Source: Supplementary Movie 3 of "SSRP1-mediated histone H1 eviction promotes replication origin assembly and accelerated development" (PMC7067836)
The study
The authors use frog egg extracts and embryos to ask how SSRP1, a subunit of the chromatin remodeller FACT, and the linker histone H1 relate to DNA replication origins, cell cycle length and early development.

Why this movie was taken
It tests one part of SSRP1, its N-terminal domain (NTD, about the first 180 amino acids), in whole embryos. Embryos made by in vitro fertilisation were dejellied and injected at the one-cell stage. Top panel: buffer-injected controls. Bottom panel: embryos injected with Myc-tagged NTD mRNA. The supplement says twelve embryos; more are visible, some cut by the frame edge. Imaging is by colour stereomicroscope with fibre optic light, with no fluorescent marker. The methods give one frame every 3 min over about 8 h (159 frames). No clock or scale bar is printed, and the age at the first frame is not stated.

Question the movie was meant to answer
Does NTD mRNA change the number or timing of the early cleavage divisions compared with buffer, or leave them unchanged?

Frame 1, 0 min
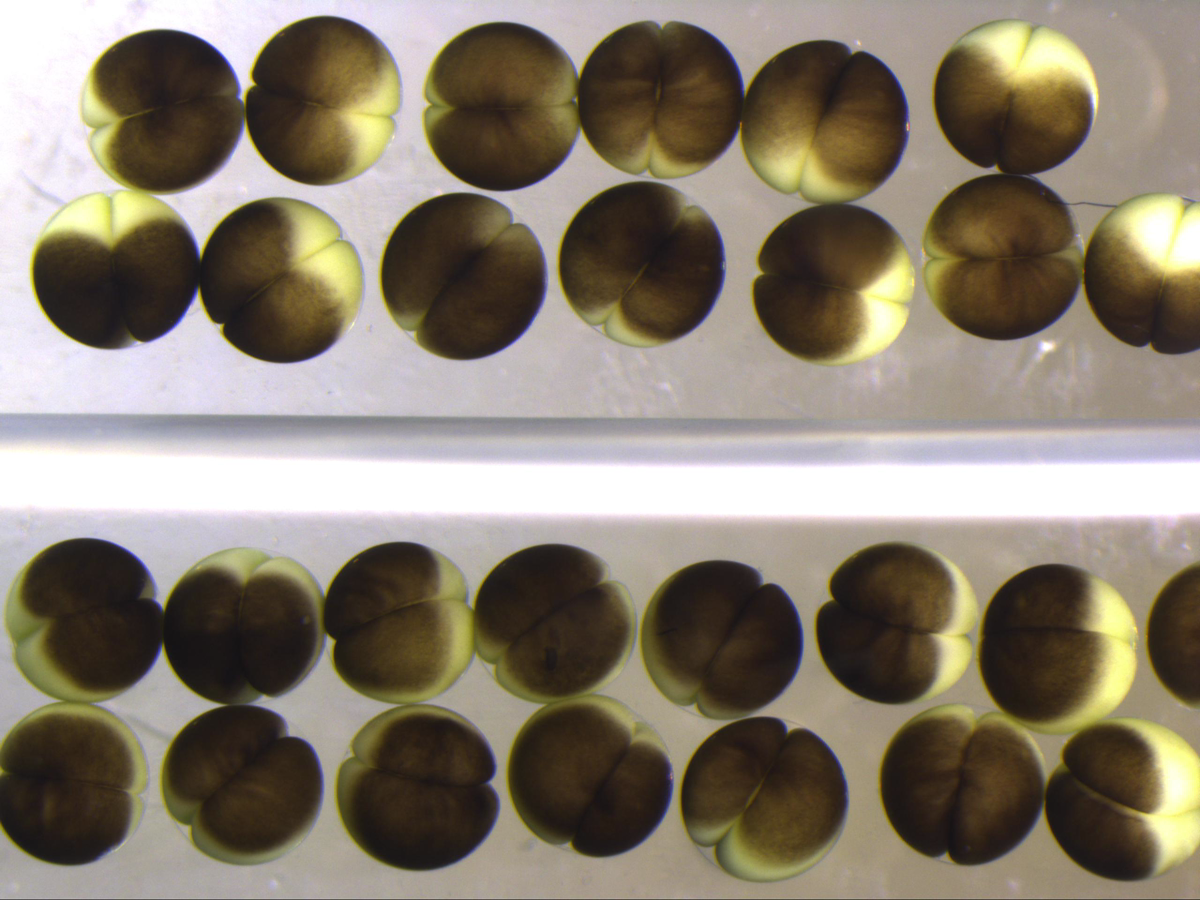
These Xenopus embryos are single giant cells being partitioned without growth: each has a pigmented animal hemisphere and a pale, yolk-rich vegetal one, the contrast coming from natural pigment. In normal embryos the first cycle is long. The next eleven or so alternate rapidly between DNA replication and mitosis, roughly every half hour with almost no gap phases, running on maternal proteins and RNA until the mid-blastula transition. Such short S phases need closely spaced replication origins, so chromatin that limits origin firing could in principle set the pace. FACT, which contains SSRP1, and histone H1 are candidates for that control. The injected mRNA must first be translated, and the NTD fragment might then compete with or mimic part of SSRP1; buffer controls for the injection itself.

At this first frame, essentially every embryo whose surface can be judged, in both groups, is at the two-cell stage. A single furrow divides the animal cap into two similar blastomeres and, where the embryo lies tilted, cuts into the pale yolky side too. No second furrow is evident. The groups therefore match in stage, but one frame cannot show how far through the second cycle each group is, so a lag of part of a cycle could be hidden. One NTD embryo carries a small dark mark on one blastomere, possibly its injection site. Later divisions will be the real test.

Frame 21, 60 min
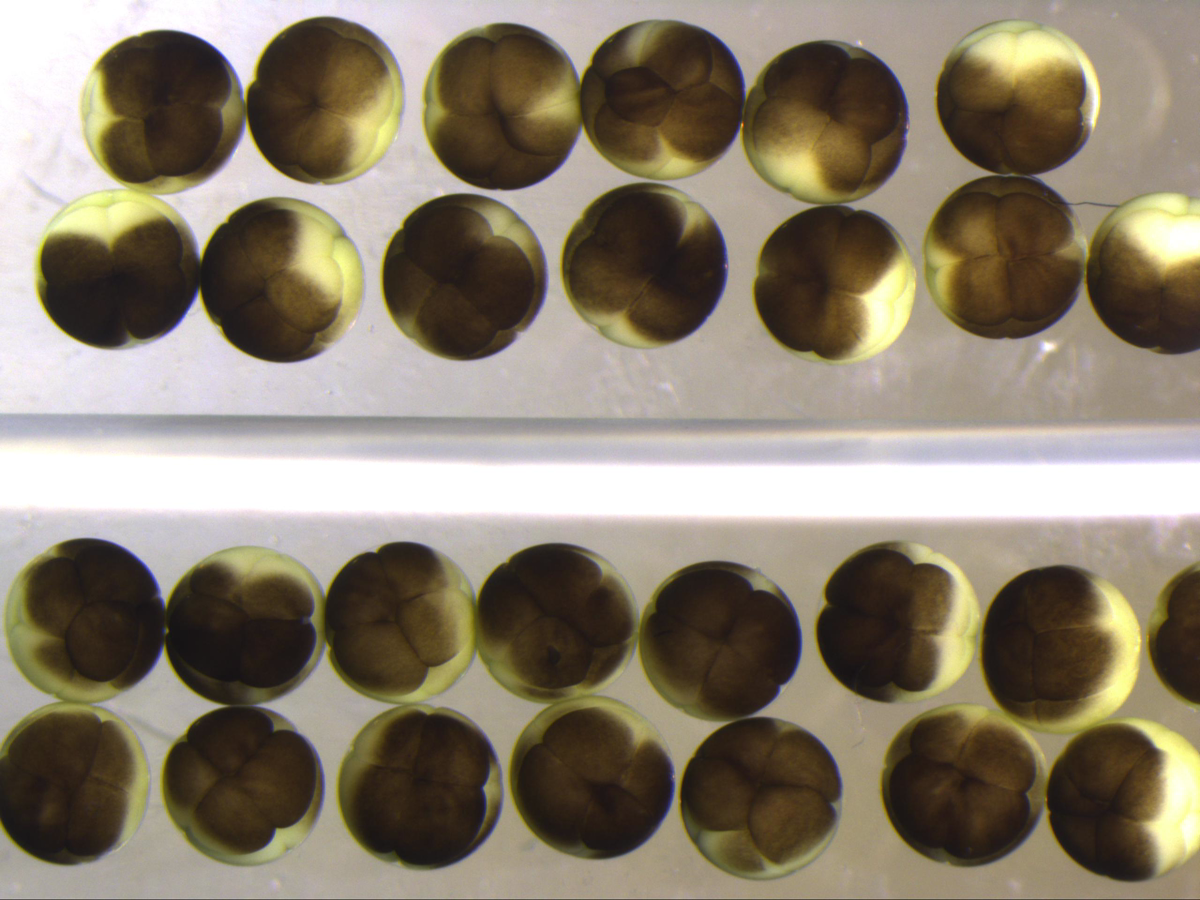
Both groups complete two synchronous rounds of replication and mitosis here, taking most embryos with a readable surface from two to eight cells. The second furrow crosses the first through the animal pole. The third runs around the embryo above the equator, leaving a lobed quartet of pigmented animal blastomeres over larger vegetal cells. In normal embryos the third spindles align along the animal-vegetal axis, and their position above the yolk probably explains this unequal split.

The NTD embryos trail. Most controls open the second furrow between 3 and 9 min and NTD embryos between about 15 and 21 min. The third appears at about 36–39 min in controls and 45–51 min with NTD. Both groups therefore take roughly 30 min between these cleavages, and the lag stays near 10–12 min rather than growing. Controls were thus about to divide at the start while NTD embryos were a third of a cycle behind. This probably reflects an earlier offset, such as fertilisation or injection timing, though a first or second cycle lengthened in the NTD embryos is possible.

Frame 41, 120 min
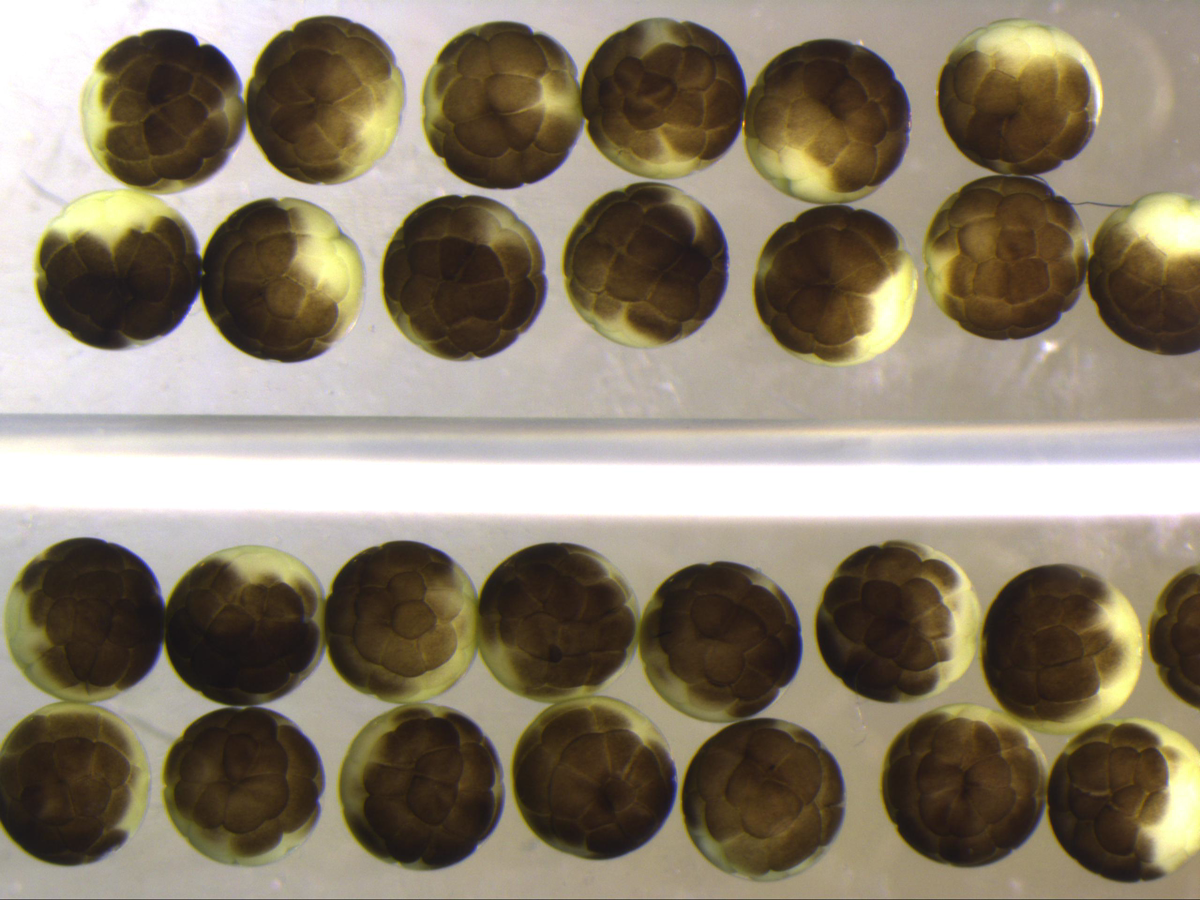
Both groups complete two more rounds of replication and mitosis, so most embryos with a readable animal cap go from about eight to roughly 32 cells. The fourth furrows run through the animal pole and split the pigmented quartet. The fifth mostly cut across them, leaving an inner rosette ringed by outer cells. Embryo size stays the same, as expected of cleavage without growth. Between divisions the blastomeres flatten together, then new furrows deepen the surface again, probably following the cyclin B–Cdk1 oscillator that drives these cycles in frog eggs.

Controls show the fourth furrow by 69 min and the fifth by 99 min, while NTD embryos show them by 81 and 111 min. Each group therefore takes about 30 min per cycle, and the lag stays near 12 min within the sampling. This strengthens the case for an offset acquired before the movie, and gives no sign so far that accumulating NTD progressively slows replication or skips divisions.

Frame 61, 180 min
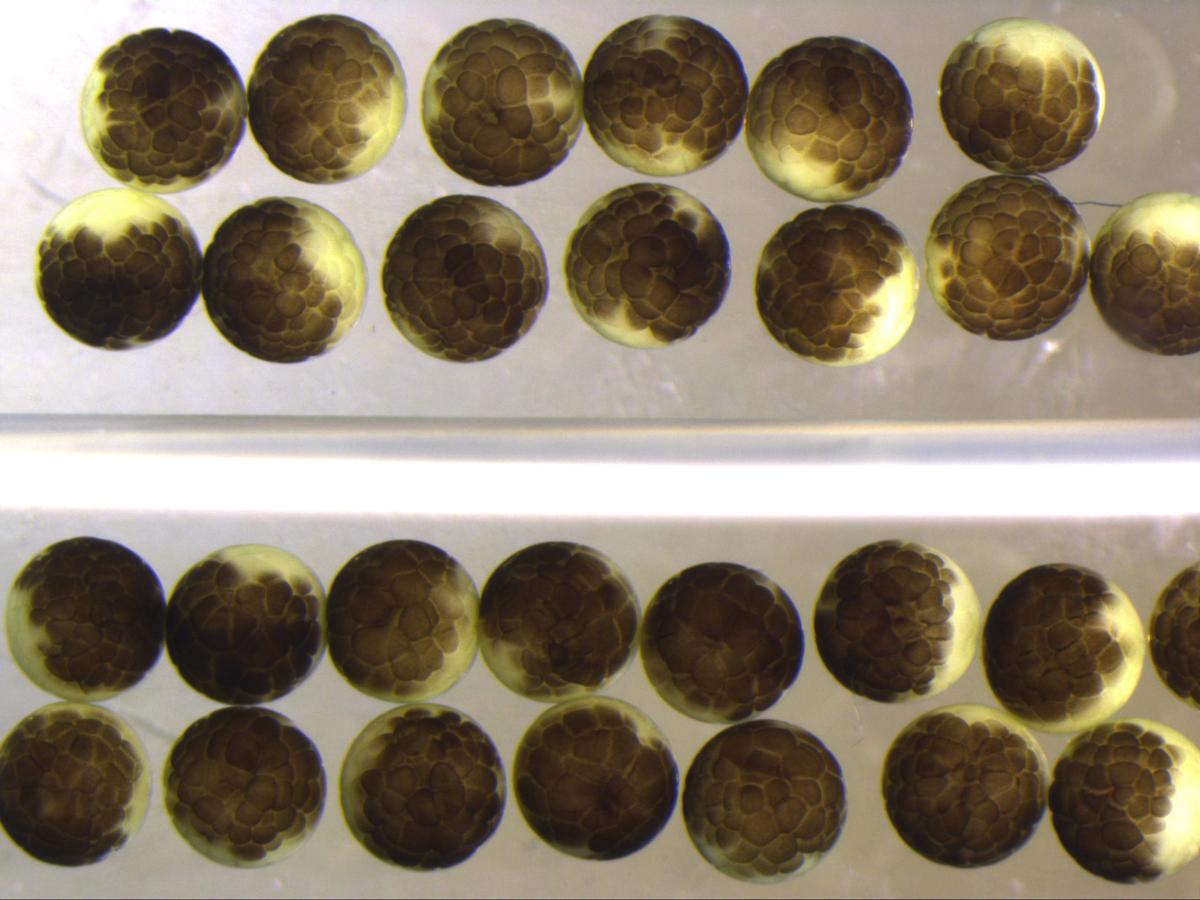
Both groups pass through two more rapid replication–mitosis rounds and become early blastulae. Their animal caps now carry many blastomeres clearly smaller than those of the nominal 32-cell stage, consistent with roughly 64 and then 128 cells. Surface counts are becoming a minimum, because in normal embryos some divisions now place daughters inside. The cells nearest the yolk remain larger in embryos tilted enough to judge, probably because yolk displaces the spindle and hinders furrowing.

Control caps divide together around 134 min (sixth) and 166 min (seventh), smoothing in between. NTD caps do so around 146 and 178 min. Both groups thus repeat every 31–33 min, and the lag is still about 12 min, as it was at the fourth and fifth cleavages. NTD cycles therefore run at near-control pace, with no sign of arrest or skipped divisions, well before the expected mid-blastula transition.

In the one NTD embryo with a dark mark, the mark has become a small, round, dark cell-like body by about 160–180 min, lying among normal blastomeres that divide around it.

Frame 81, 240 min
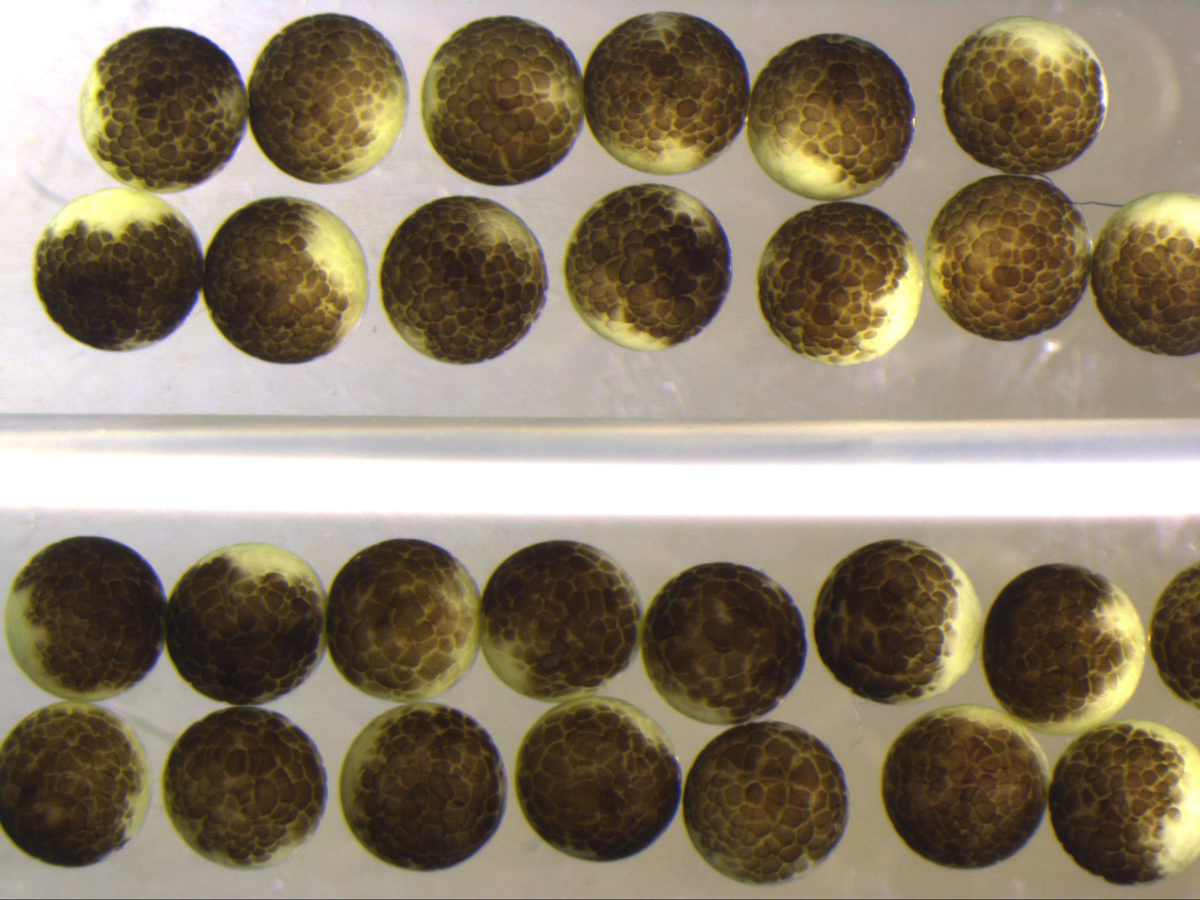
Control blastomeres pass through two more rapid rounds of replication and mitosis, reaching a mid-sized blastula of nominally 256 and then about 512 cells. Their caps divide together around 199 min (eighth) and 231 min (ninth), so the cycle still takes about 32 min and maternal supplies are still driving it. Their animal cells get finer while the embryos keep the same size, and the cells nearest the yolk remain coarser.

NTD embryos complete the eighth division at about 211 min, and at 240 min many are only opening the ninth furrows. Their animal blastomeres are therefore visibly larger than the controls' at this instant, because controls have only just divided. The lag is still about 12 min, so this is a phase difference and not a missing division; NTD evidently neither blocks cleavage nor clearly slows or speeds it.

In the marked NTD embryo the round body has turned grey, and at about 213 min it divides into two round grey cells, in step with that embryo's eighth division. It is therefore a living cell or cell fragment with a working cycle, bulging from the surface rather than joined smoothly to its neighbours, possibly after injection damage.

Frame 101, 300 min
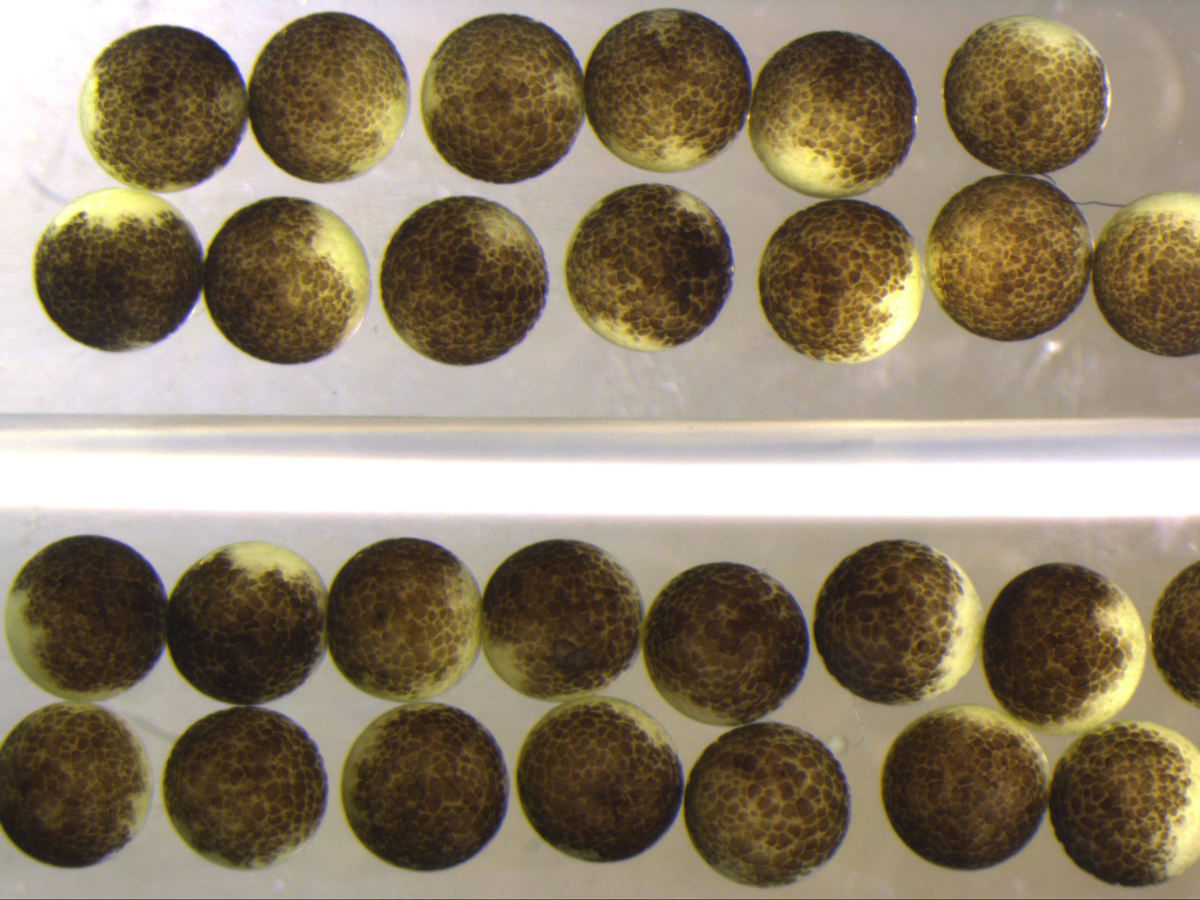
Controls add their tenth and eleventh rounds of replication and mitosis, centred near 262 and 295 min, which brings them to nominally about 2,000 cells, close to the expected mid-blastula transition; single cells can no longer be counted reliably. The interval is still 32–33 min. Around 288–300 min some caps hold fine and coarse cells at once because division reaches one side of the cap a few minutes before the other, like a sweeping mitotic wave, rather than because synchrony is lost.

NTD caps finish the ninth division near 242 min and complete the tenth near 275 min; at 300 min most are only approaching or entering the eleventh, so they still look coarser than controls. The lag remains about 12–14 min and cycle length matches, giving no clear sign of slowed or accelerated cycling. In other work, rising DNA content titrates limiting replication-initiation factors and lengthens S phase from about cycle 12 (PMC5505860); neither group visibly shows that slowing yet.

In the marked NTD embryo the grey cells divide again with that embryo's ninth and tenth rounds, near 246 and 279 min, from two to about four or five and then to a cluster of smaller ones. By 300 min the cluster is merging into a grey patch.

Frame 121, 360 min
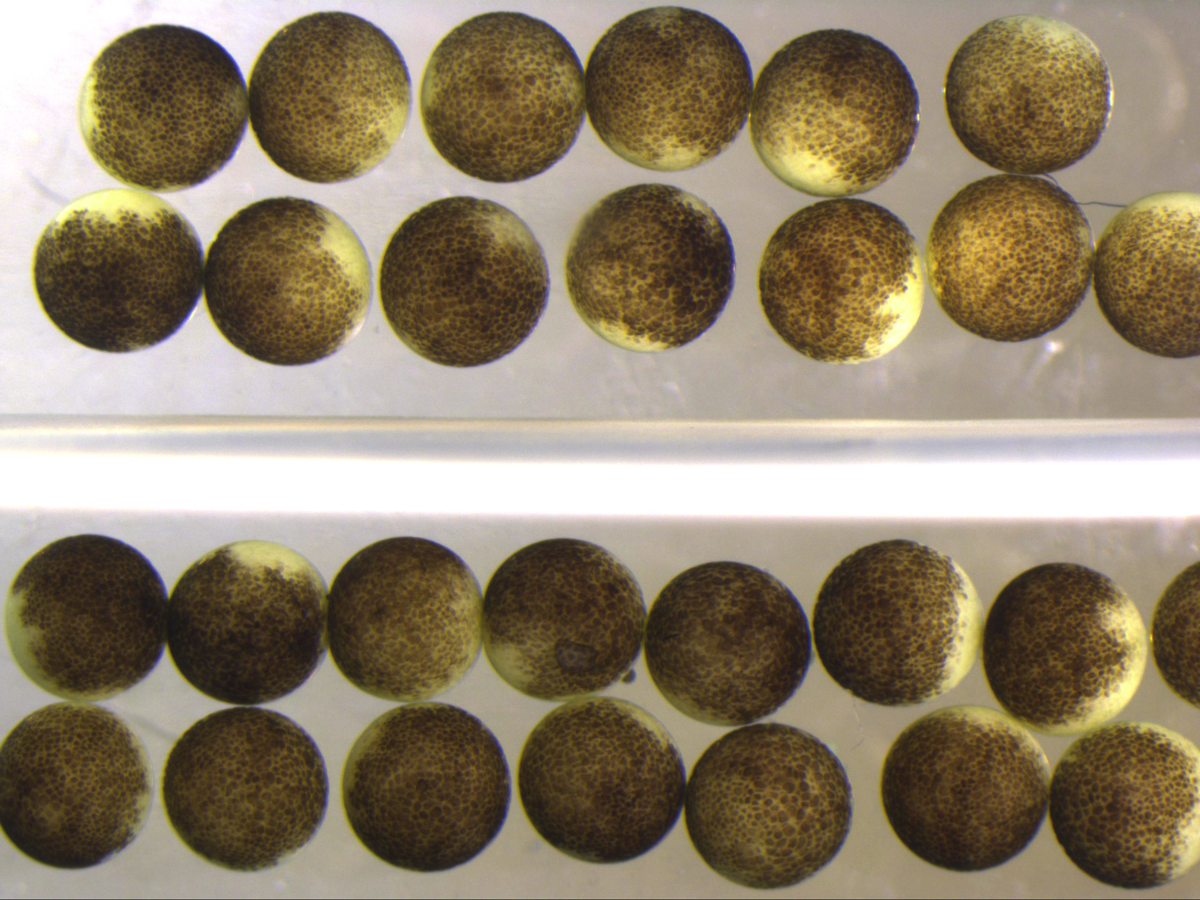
Controls complete a twelfth round that is still shared across each cap, centred near 327 min: cells round up, split and smooth over together within about 10 min. They then pause, and the thirteenth is only getting under way in most caps at about 355–360 min, the first hint of a longer cycle. Division reaches different parts of a cap at slightly different times, so fine and coarser cells lie side by side. Nominally controls now hold about 4,000 cells.

NTD caps divide near 310 min (eleventh) and 344 min (twelfth), about 15–17 min behind. At 360 min both groups have therefore completed twelve divisions and look about equally fine, because controls are about to divide again. This is a coincidence of phase and not a catch-up. In X. laevis the lengthening from cycle 12 is attributed to titration of limiting replication factors by rising DNA, reinforced by Chk1-driven destruction of one of them, Drf1; inhibiting Chk1 alone barely changes the timing (PMC5505860). None of these molecules, nor zygotic transcription, is reported here.

In the marked NTD embryo the grey cluster settles into one smooth-edged patch by about 315–325 min, while a separate dark body appears abruptly at the embryo's edge at about 309 min. The body may be a shed cell, but it does not visibly come from the patch. The rest of the cap keeps dividing.

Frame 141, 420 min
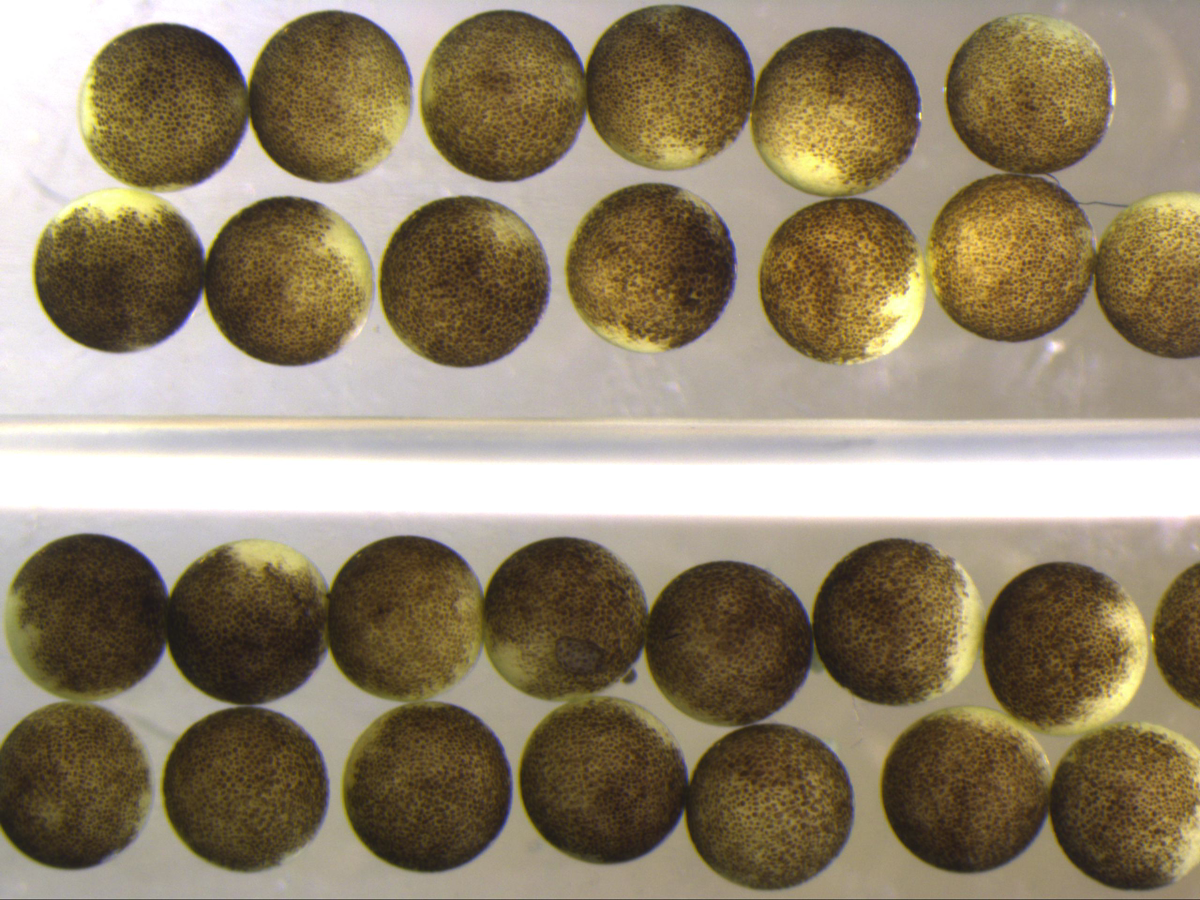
Both groups now cycle more slowly. Controls pass through the thirteenth division near 364 min, about 36 min after the twelfth instead of the usual 32, and then through a weak, spread-out fourteenth between about 390 and 420 min. NTD embryos follow with the thirteenth near 381 min, about 37 min after their twelfth, and a similarly scattered fourteenth in progress by the end. The slowdown therefore arrives after the same number of divisions in both groups, which argues against NTD shifting the mid-blastula transition by a whole cycle. In X. laevis, cycles 12–15 lengthen because S phase lengthens as replication initiation factors become limiting (PMC5505860). Divisions that send daughters inward go uncounted here.

The lag is still readable at the thirteenth division, at roughly 16 min. At the fourteenth it blurs, because the cells of a single cap now divide over a much broader window than before. At 375 min NTD caps are again visibly coarser than controls, and by 420 min only slightly so.

The grey patch in one NTD embryo becomes sharper-edged and somewhat larger, with small dark spots like the neighbouring cells visible within it, while its surrounding cells keep dividing. The pigment border barely moves and no blastopore is visible, although most vegetal sides are hidden.

